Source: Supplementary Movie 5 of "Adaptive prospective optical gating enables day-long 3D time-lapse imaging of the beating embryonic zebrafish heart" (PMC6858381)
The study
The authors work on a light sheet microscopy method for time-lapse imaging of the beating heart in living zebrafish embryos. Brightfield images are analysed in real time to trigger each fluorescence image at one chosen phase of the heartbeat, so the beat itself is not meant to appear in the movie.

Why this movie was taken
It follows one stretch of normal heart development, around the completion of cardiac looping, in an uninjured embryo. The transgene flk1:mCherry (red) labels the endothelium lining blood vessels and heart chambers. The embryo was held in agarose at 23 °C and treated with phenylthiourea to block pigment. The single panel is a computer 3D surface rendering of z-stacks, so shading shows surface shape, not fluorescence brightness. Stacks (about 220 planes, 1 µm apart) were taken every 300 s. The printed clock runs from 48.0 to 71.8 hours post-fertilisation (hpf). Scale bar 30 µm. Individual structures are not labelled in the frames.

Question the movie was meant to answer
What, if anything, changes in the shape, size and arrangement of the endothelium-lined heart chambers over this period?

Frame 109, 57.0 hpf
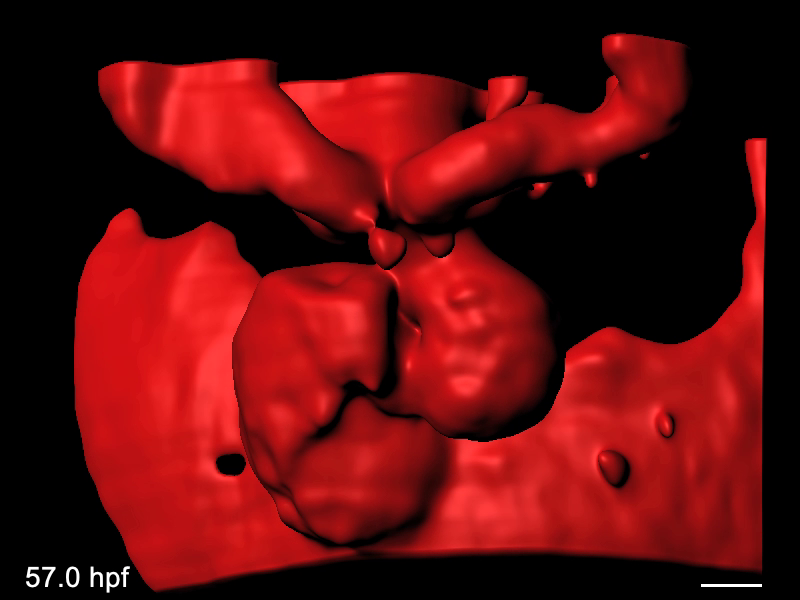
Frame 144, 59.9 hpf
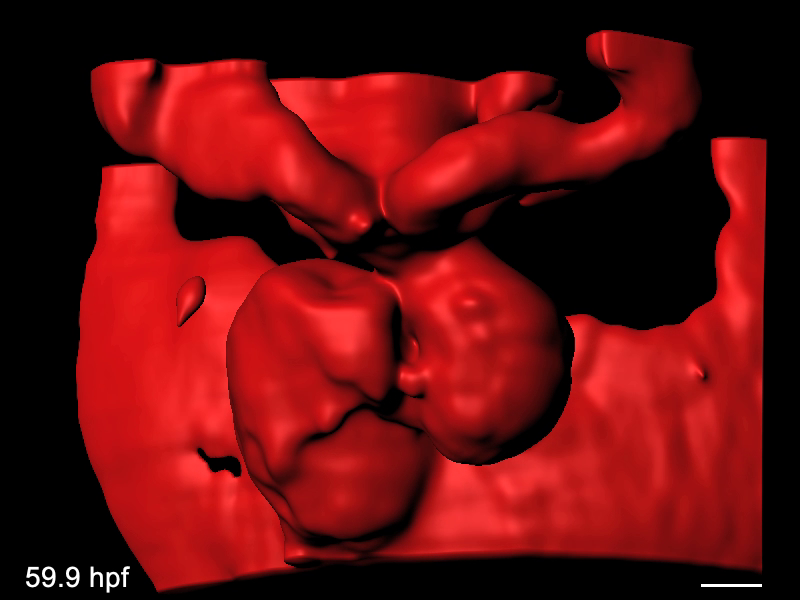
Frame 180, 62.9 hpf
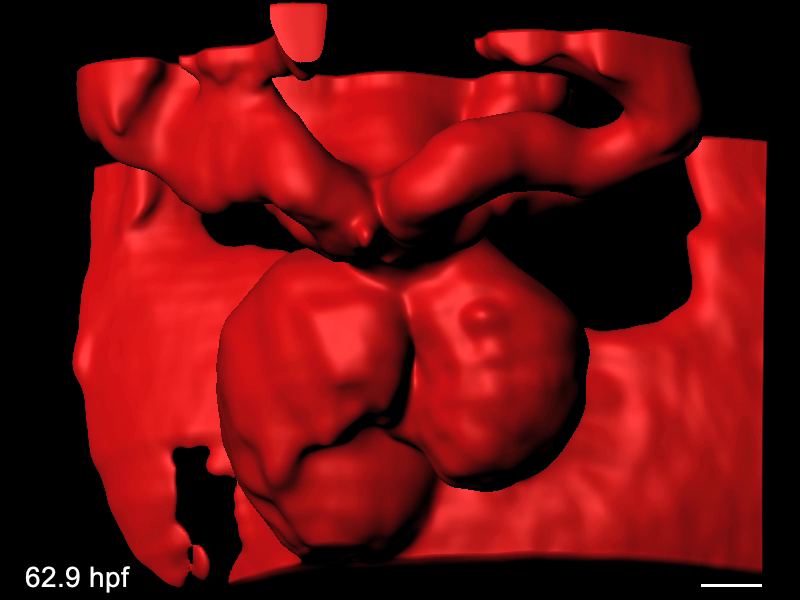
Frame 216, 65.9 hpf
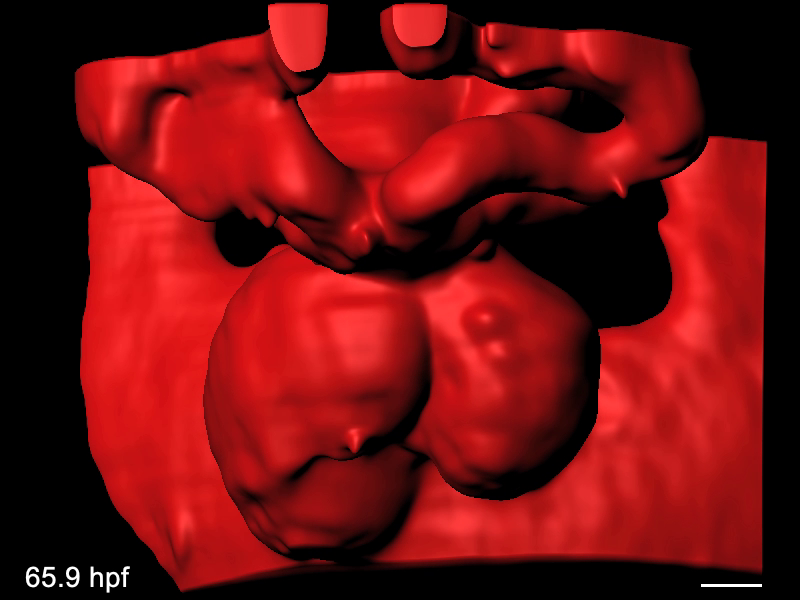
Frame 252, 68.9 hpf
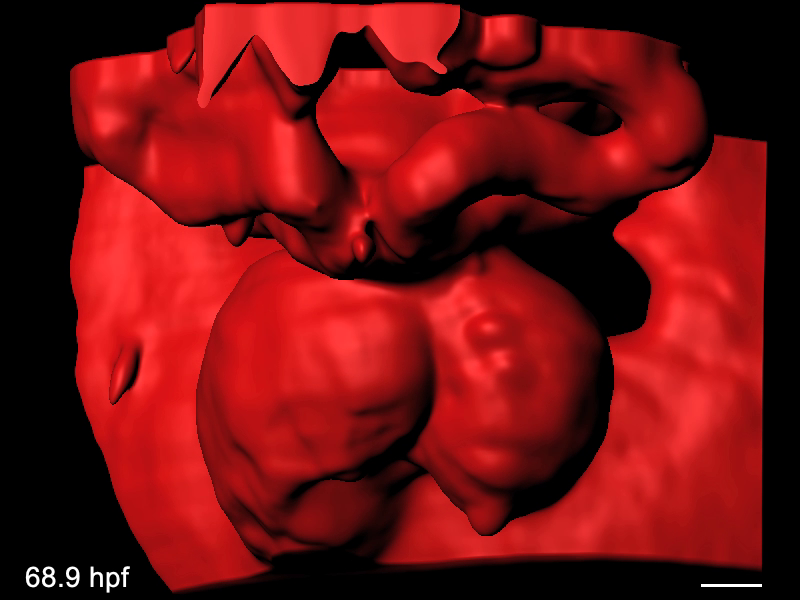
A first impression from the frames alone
One endocardial relief site persists and enlarges at a fixed address while the surrounding wall grows. The upper mark starts as a small spot around 56-57 hpf. It becomes a broad dome-like feature with a dark surrounding ring, roughly doubling in apparent width by eye by 71.8 hpf, and it keeps its place relative to the chamber as the wall moves. The smaller lower mark does not grow as clearly. The notes treat the two as a stable pair; growth of a single dominant site is new. Endocardial outpocketing toward the muscle accompanies early trabeculation, but one isolated site is unlike an array of ridges. It could be a focal outpocketing, a local gap in cardiac jelly or a bright cell cluster inflating the surface. Its sign is less certain than the notes state: frontal lighting can make a pit look like a bump, and at 57.0 hpf the mark looks slit-like.

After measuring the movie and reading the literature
One small bulge persists on heart's inner lining
In one zebrafish embryo, a small raised spot forms on the rendered inner lining of the main pumping chamber near its exit, stays put for about 16 hours, and widens early on before levelling off while the chamber keeps growing.

What decides this finding could not be tested: there are no raw sections, no muscle or jelly marker and no second embryo. What follows concerns one mark in one embryo.

The mark is real relief in the render. A bright spot enclosed by a darker ring is found in 186 of 193 frames from 95 to 287, against 25 of 965 tests at control points on the same ventricle. A ridge at 48-54 hpf splits, leaving a round upper spot by about 55-56 hpf. The spot then rides with the wall, keeping roughly a third across and a quarter down the chamber.

Its enlargement is overstated. Vertical extent rises about 1.5-1.7-fold by about 64-65 hpf, then stops; left half-width rises only 1.35-fold, and the highlight never widens. The ventricle grew 1.3 by 1.37-fold by eye, so most of the widening is what chamber growth would give. Afterwards the mark does not keep pace with the chamber.

Its sign can be read. Five detached convex blobs are lit up-left and shaded low-right, and the mark has the same polarity: it is a bump. The slit look near 57 hpf coincides with a passing blob.

Whether the bump is wall or cell stays open. Movie 4, the projection of the same stacks, has a rounded knob on the ventricular edge beside the outflow tract, clear at frames 145-230. Its mapped position agrees with the mark's, and transient objects just above it appear over the mark in the render. But co-movement proves little: the mark correlates with the knob at 0.96, and equally with an unrelated bright focus and the ventricle edge; the detrended correlation is only 0.45. The knob is weak before frame 120, when the mark is already distinct, and fades late, when the mark does not. The saturated focus is about 54 µm away and later, so it is not the mark, but a dimmer cell is possible.

I favour an outward endocardial bulge (about 65%), perhaps linked to early trabeculation (about 40%, inferred). Stable endocardial protrusions and touchdowns, mostly in the outer curvature, are published, and hematopoietic cells attach near the outflow from 56 hpf. The source paper's text and Fig. 3 do not mention the bump. What is left as new is the time course of one broad bump in one embryo. A few slices through the raw stack would settle wall against cell.

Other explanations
1. Bright cell or cluster inflating the isosurface (about 30%). FOR: the knob looks like a bright rounded blob; Imaris surfaces depend on intensity; blood progenitors settle on this endocardium near the outflow from 56 hpf. A saturated focus does appear on the outer ventricular wall (largest saturated area 655 px at frame 156, about 820-1510 px from frame 220). AGAINST: that focus maps to render x about 618 against the mark's 505 at frame 287 (about 54 µm off) and saturates about 60 frames after the mark appears; puncta at MIP x 557-580 map about 20 µm off. The knob is not seen saturated. A dimmer cell at the knob is not excluded.

2. Extracardiac flk1+ cell stuck to the heart (about 5-10%). FOR: transient blobs cross this site. AGAINST: about 16 h at one address and a smooth foot.

3. Pit seen by lighting inversion (under 5%). AGAINST: same polarity as 5 of 5 convex reference blobs.

4. Threshold or bleach correction contributing to width (about 30% as contributor). FOR: Fig. 3 used exp(n/500), about 1.8x by frame 287; whether the render did is not stated. AGAINST: the width plateaus while that factor keeps rising.

5. Simple scaling with the chamber. Explains the 1.35x half-width; the 1.5-1.7x vertical extent slightly exceeds it, but the bottom edge borders the lower patch, so this excess is uncertain. After about 64.6 hpf the mark does not even keep pace.

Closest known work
PMC8916774 (opened by passages), the nearest: zebrafish endocardial protrusions and stable touchdowns toward myocardium; 79% and 83% of ventricular protrusions lie in the outer curvature at 60 and 72 hpf. Same: outward endocardial relief, stage, stability. Differs: several membrane protrusions per ventricle, not one broad bump near the outflow followed for hours. Left as new: only the hours-long time course of one broad bump in one embryo.

PMC11366026 (opened by passages): hematopoietic cells on the luminal endocardium, 66.5% at the ventricular outer curvature close to the outflow, increasing from 56 hpf. Same place and timing; differs as luminal cells. May explain the separate saturated focus, or the mark itself if rival 1 is right (inference).

PMC9203006 (opened by passages): endocardial ridges and grooves at 3 dpf, outer curvature; an array, not tracked over development.

PMC11778784 (opened by passages): averaged 34-74 hpf heart and ECM morphometry; no isolated bump in the passages read.

PMC11266798 (abstract only): cardiac ECM remodelling.

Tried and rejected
Mark as the saturated focus: rejected (about 54 µm apart after mapping, later onset). Mark as puncta at MIP x 557-580: unlikely (about 20 µm off). Pit: rejected by lighting polarity. Co-movement as proof that knob and mark are one: rejected, because unrelated points co-move equally (r 0.95-0.96). Automatic knob outline: failed. Continued growth to 71.8 hpf: not supported. The linear x mapping has errors up to about 27 px and the render viewpoint is unknown.

